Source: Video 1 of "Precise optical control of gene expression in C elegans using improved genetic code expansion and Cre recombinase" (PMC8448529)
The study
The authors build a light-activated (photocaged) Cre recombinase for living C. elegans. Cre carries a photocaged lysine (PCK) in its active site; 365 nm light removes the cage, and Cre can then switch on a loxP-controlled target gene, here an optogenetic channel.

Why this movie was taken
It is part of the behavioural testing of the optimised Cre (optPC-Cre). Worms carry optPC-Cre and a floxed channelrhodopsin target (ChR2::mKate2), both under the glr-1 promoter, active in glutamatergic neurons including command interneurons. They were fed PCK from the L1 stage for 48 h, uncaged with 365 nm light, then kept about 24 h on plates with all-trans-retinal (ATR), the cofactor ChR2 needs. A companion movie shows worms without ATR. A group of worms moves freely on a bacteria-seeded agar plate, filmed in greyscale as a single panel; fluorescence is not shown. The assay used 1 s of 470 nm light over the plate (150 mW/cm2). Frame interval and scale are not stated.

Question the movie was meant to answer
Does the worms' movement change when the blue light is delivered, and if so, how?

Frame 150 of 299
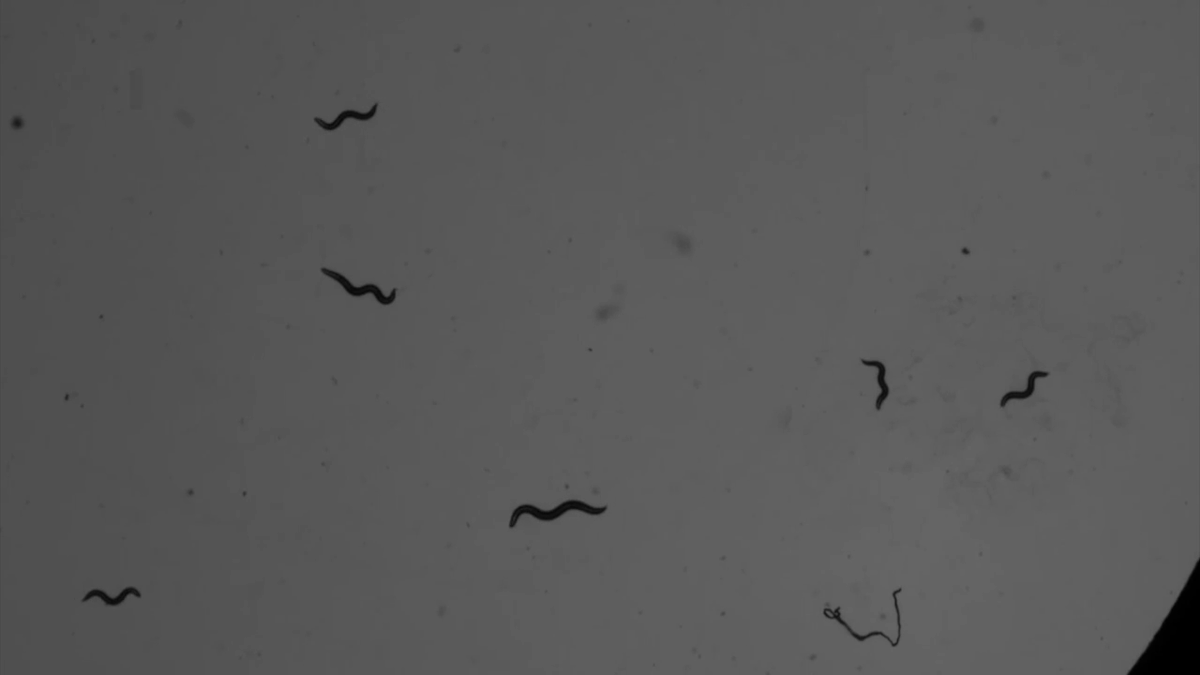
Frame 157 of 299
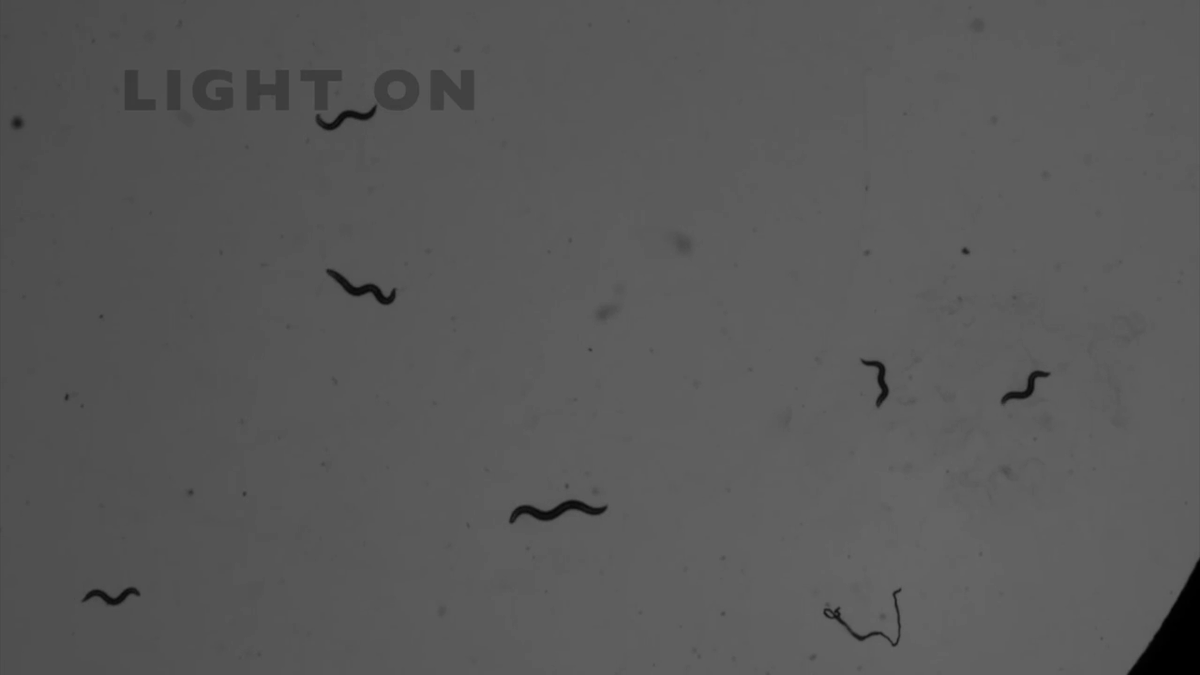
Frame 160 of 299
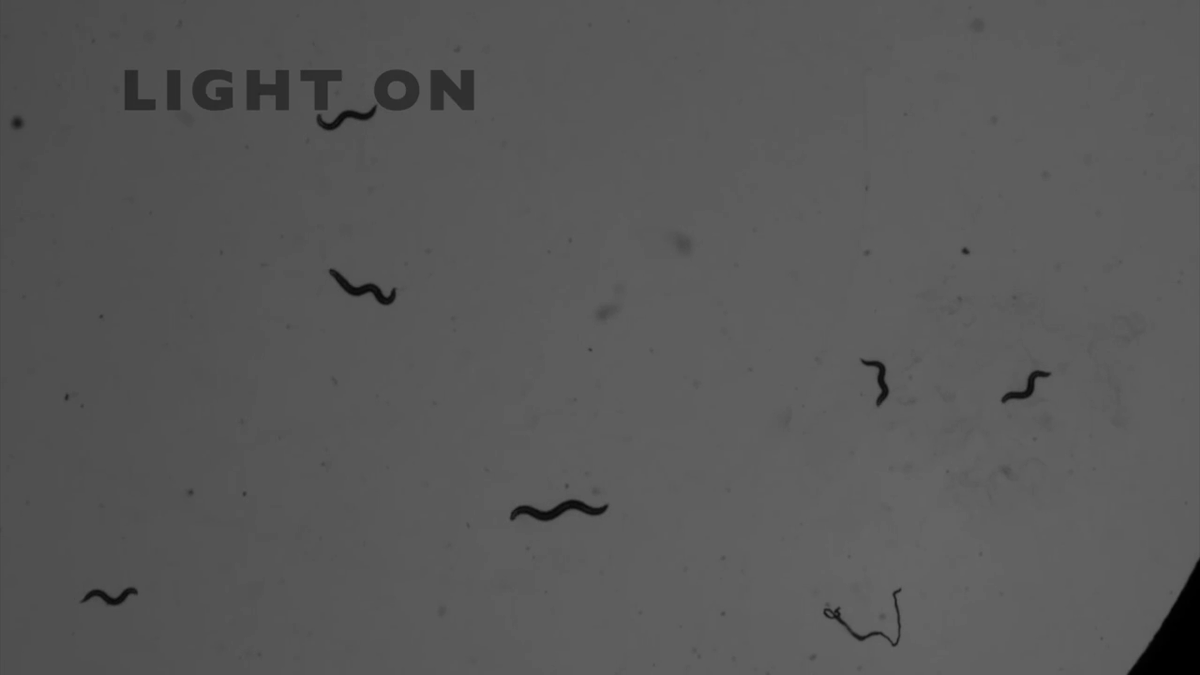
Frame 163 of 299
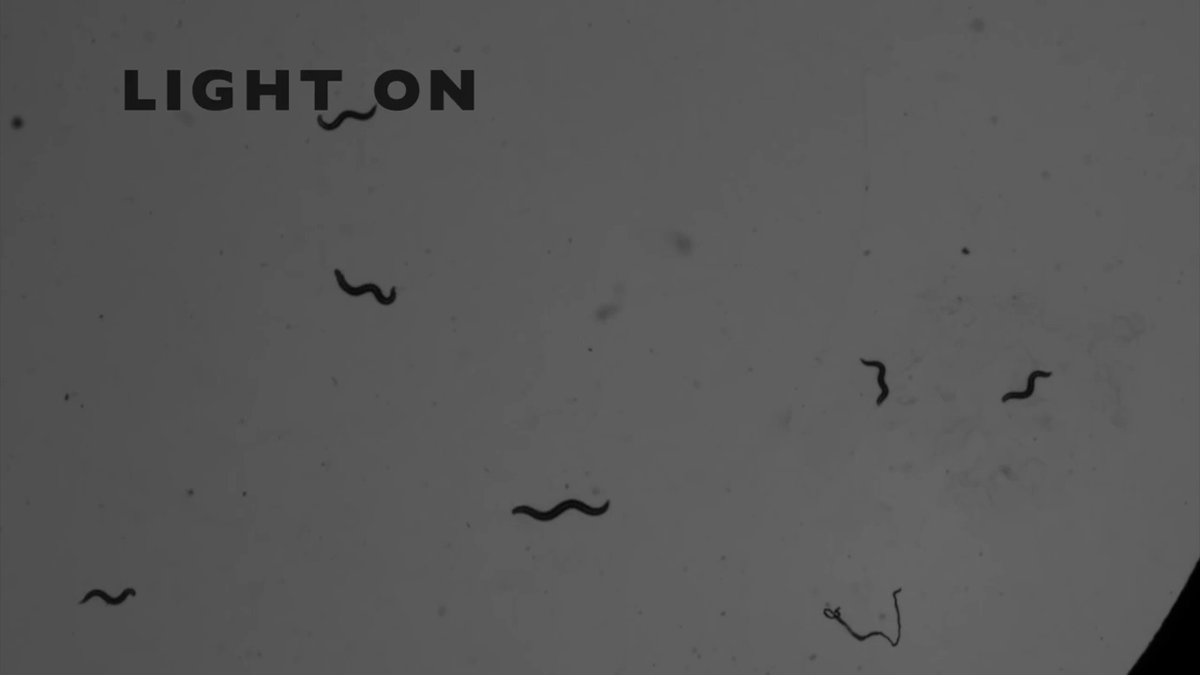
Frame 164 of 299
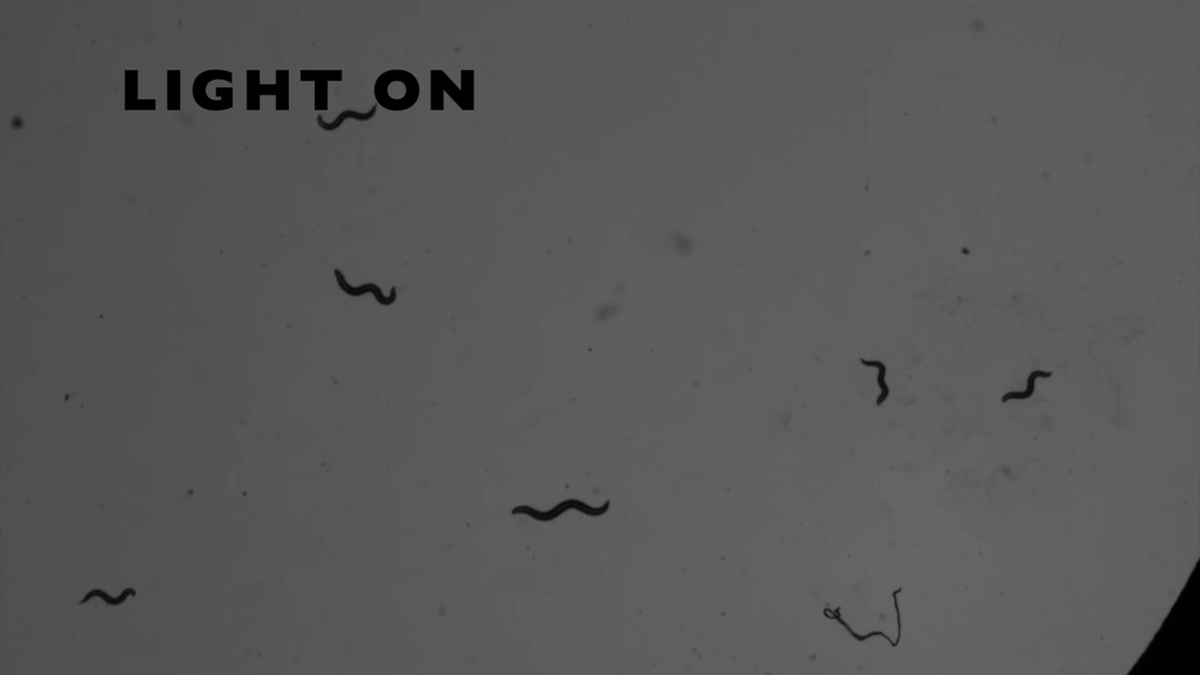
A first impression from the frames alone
Moving and motionless worms change state together when the light is marked, and most slide tailward. Frames: between about 150 and 157 the lower-left runner stops and starts backing, the largest draws in its leading end, and a motionless worm starts to slide. The uppermost stops advancing and backs later. The two runners were on opposite courses and each moves against its own, so a shared spatial or mechanical cue is unlikely. Knowledge: glr-1 is active in reversal and forward command neurons, so net reversal is not guaranteed. Inference: uncaged Cre yielded enough ChR2 for the AVA-type drive to win. LITE-1 light avoidance could still contribute.

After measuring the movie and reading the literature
Blue light makes most worms back up
Around the blue-light mark, five of six worms, some moving and some still, clearly switch to moving tail-first (the sixth was already drifting that way), and this does not happen in the one control movie without the light-sensitive cofactor; the paper reports this result itself.

What cannot be tested comes first. No movie shows blue light on worms lacking PCK, uncaging or LITE-1, and the light is marked only by a drawn caption, so cause and exact latency are not shown by this material.

What is seen is clear. The worm below the uppermost is motionless for 148 frames and then slides tail-first; the lower-left runner and the largest, travelling in opposite directions, stop and back up; one nearly still worm on the right shifts tailward by a few pixels (visible). The uppermost halts near frame 153 and backs from about 162. The sixth worm also moves tailward but had begun to do so before the light and never exceeds its own earlier range. So five of six clearly change, four of them within about ten frames. Background brightness is steady and worms far from the caption change posture, so this is behaviour, not overlay.

The single matched control, without retinal, shows no such reversal in any of three isolated tracked worms. It is not perfectly quiet: one worm makes a sub-pixel shift during the light and another turns about a second after onset. A small light-avoidance contribution is therefore possible. The best explanation is channelrhodopsin driving glr-1 neurons, with backward command prevailing; the neurons themselves are inferred.

The paper reports exactly this, citing this movie and its control, and plots about three quarters responding with retinal against under a tenth without (Figure 3G, Figure 3-supplement 1C). The nearest earlier work I opened, PMC3080377, already found reversals on illuminating glr-1 channelrhodopsin worms. Nothing about the reversal is new.

One side measurement is worth recording, not claiming. Five of five measurable worms become 2-7% shorter around the light at three thresholds, and none of three control worms does so during the light. But front-end thickening is clear in only one of five, another shortens with no thickening, one had begun to shorten before the light, and a control worm loses about 2.5% when it turns round later. The largest worm's earlier back-up shows no shortening, so the two comparison cases disagree. Ordinary reversal mechanics is the likelier account. My literature searches found no report of it but were limited. Spontaneous reversals at higher magnification, and ChR2 excluded from head motor neurons, would settle it.

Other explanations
1. LITE-1 photophobic reversal as the main cause: about 0.06. For: Video 2's right-edge worm moves slightly during the light (0.5-0.6 px per 10 frames) and its lower worm turns about 1 s after onset; the behavioural text read names no lite-1 background. Against: the same light without ATR gives no prompt reversal in 3 of 3 tracked worms, and the paper's counts agree. A minor contribution remains possible.
2. Coincident spontaneous reversals: under 0.01 for the group. Possible for right B alone.
3. Tap or vibration at switching: about 0.02. The control movie shows no synchronous reversal.
4. Caption, compression or drift artefact: under 0.01. Posture changes occur far from the caption.
For the shortening: (a) ordinary mechanics of a reversal, about 0.5; for: the no-ATR lower worm also falls from 1.012 to 0.987 of baseline when it turns round; against: the large worm's small earlier back-up shows none. (b) Measurement bias from curled or lifted heads, about 0.3; against: three thresholds agree. (c) Direct drive of head motor neurons, about 0.2; for: clear front thickening in one worm.

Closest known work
Nearest besides the source: PMC3080377 (opened; Schultheis 2011). Same promoter, 1 s blue light, ChR2(H134R) or ChR2(C128S), reversals. Differs: direct expression, no uncaged Cre. Length is measured there for muscle and motor neuron lines; no glr-1 length measure in the passages read.
PMC8448529 (opened; source): same movie, same conclusion.
PMC3431400 (opened; Schmitt 2012): floxed ChR2 with Cre in lite-1 worms; 33-73% of AVA-directed lines respond to a 1 s pulse; its glr-1 list includes RMD and SMD. Differs: no photocaging.
PMC3397962 (opened): glr-1-driven pumps silence command neurons and stop touch-evoked reversals; the opposite manipulation.
PMC3614513, PMC8932558, PMC3703451: abstracts only.
What is left as new: nothing in the reversal; only the unproven shortening.

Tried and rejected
Against the first reader: 'each runner moves against its own course' holds for the lower-left, the largest and, later, the uppermost, but not right B. 'Together' fails for the uppermost, about 10 frames late.
Against my own first draft: thickening 'confined to the front third in four of five' was too strong; it is clear in one, brief in one, marginal in one, late and not confined in one, absent in one. In the clearest worm the tail-tip width also rises, to 1.22-1.28, and stays up at frames 240-260, which suggests measurement noise at the tips. Its length does recover only slowly, and right A stays at about 0.97 to the end, which does not fit a contraction tied to a 1 s pulse.
Failed: first length script (no output); uppermost tracking under the caption; Video 2 left-of-clump worm (leaves its box); Video 3 length test (script error, worms only about 270 px in area).

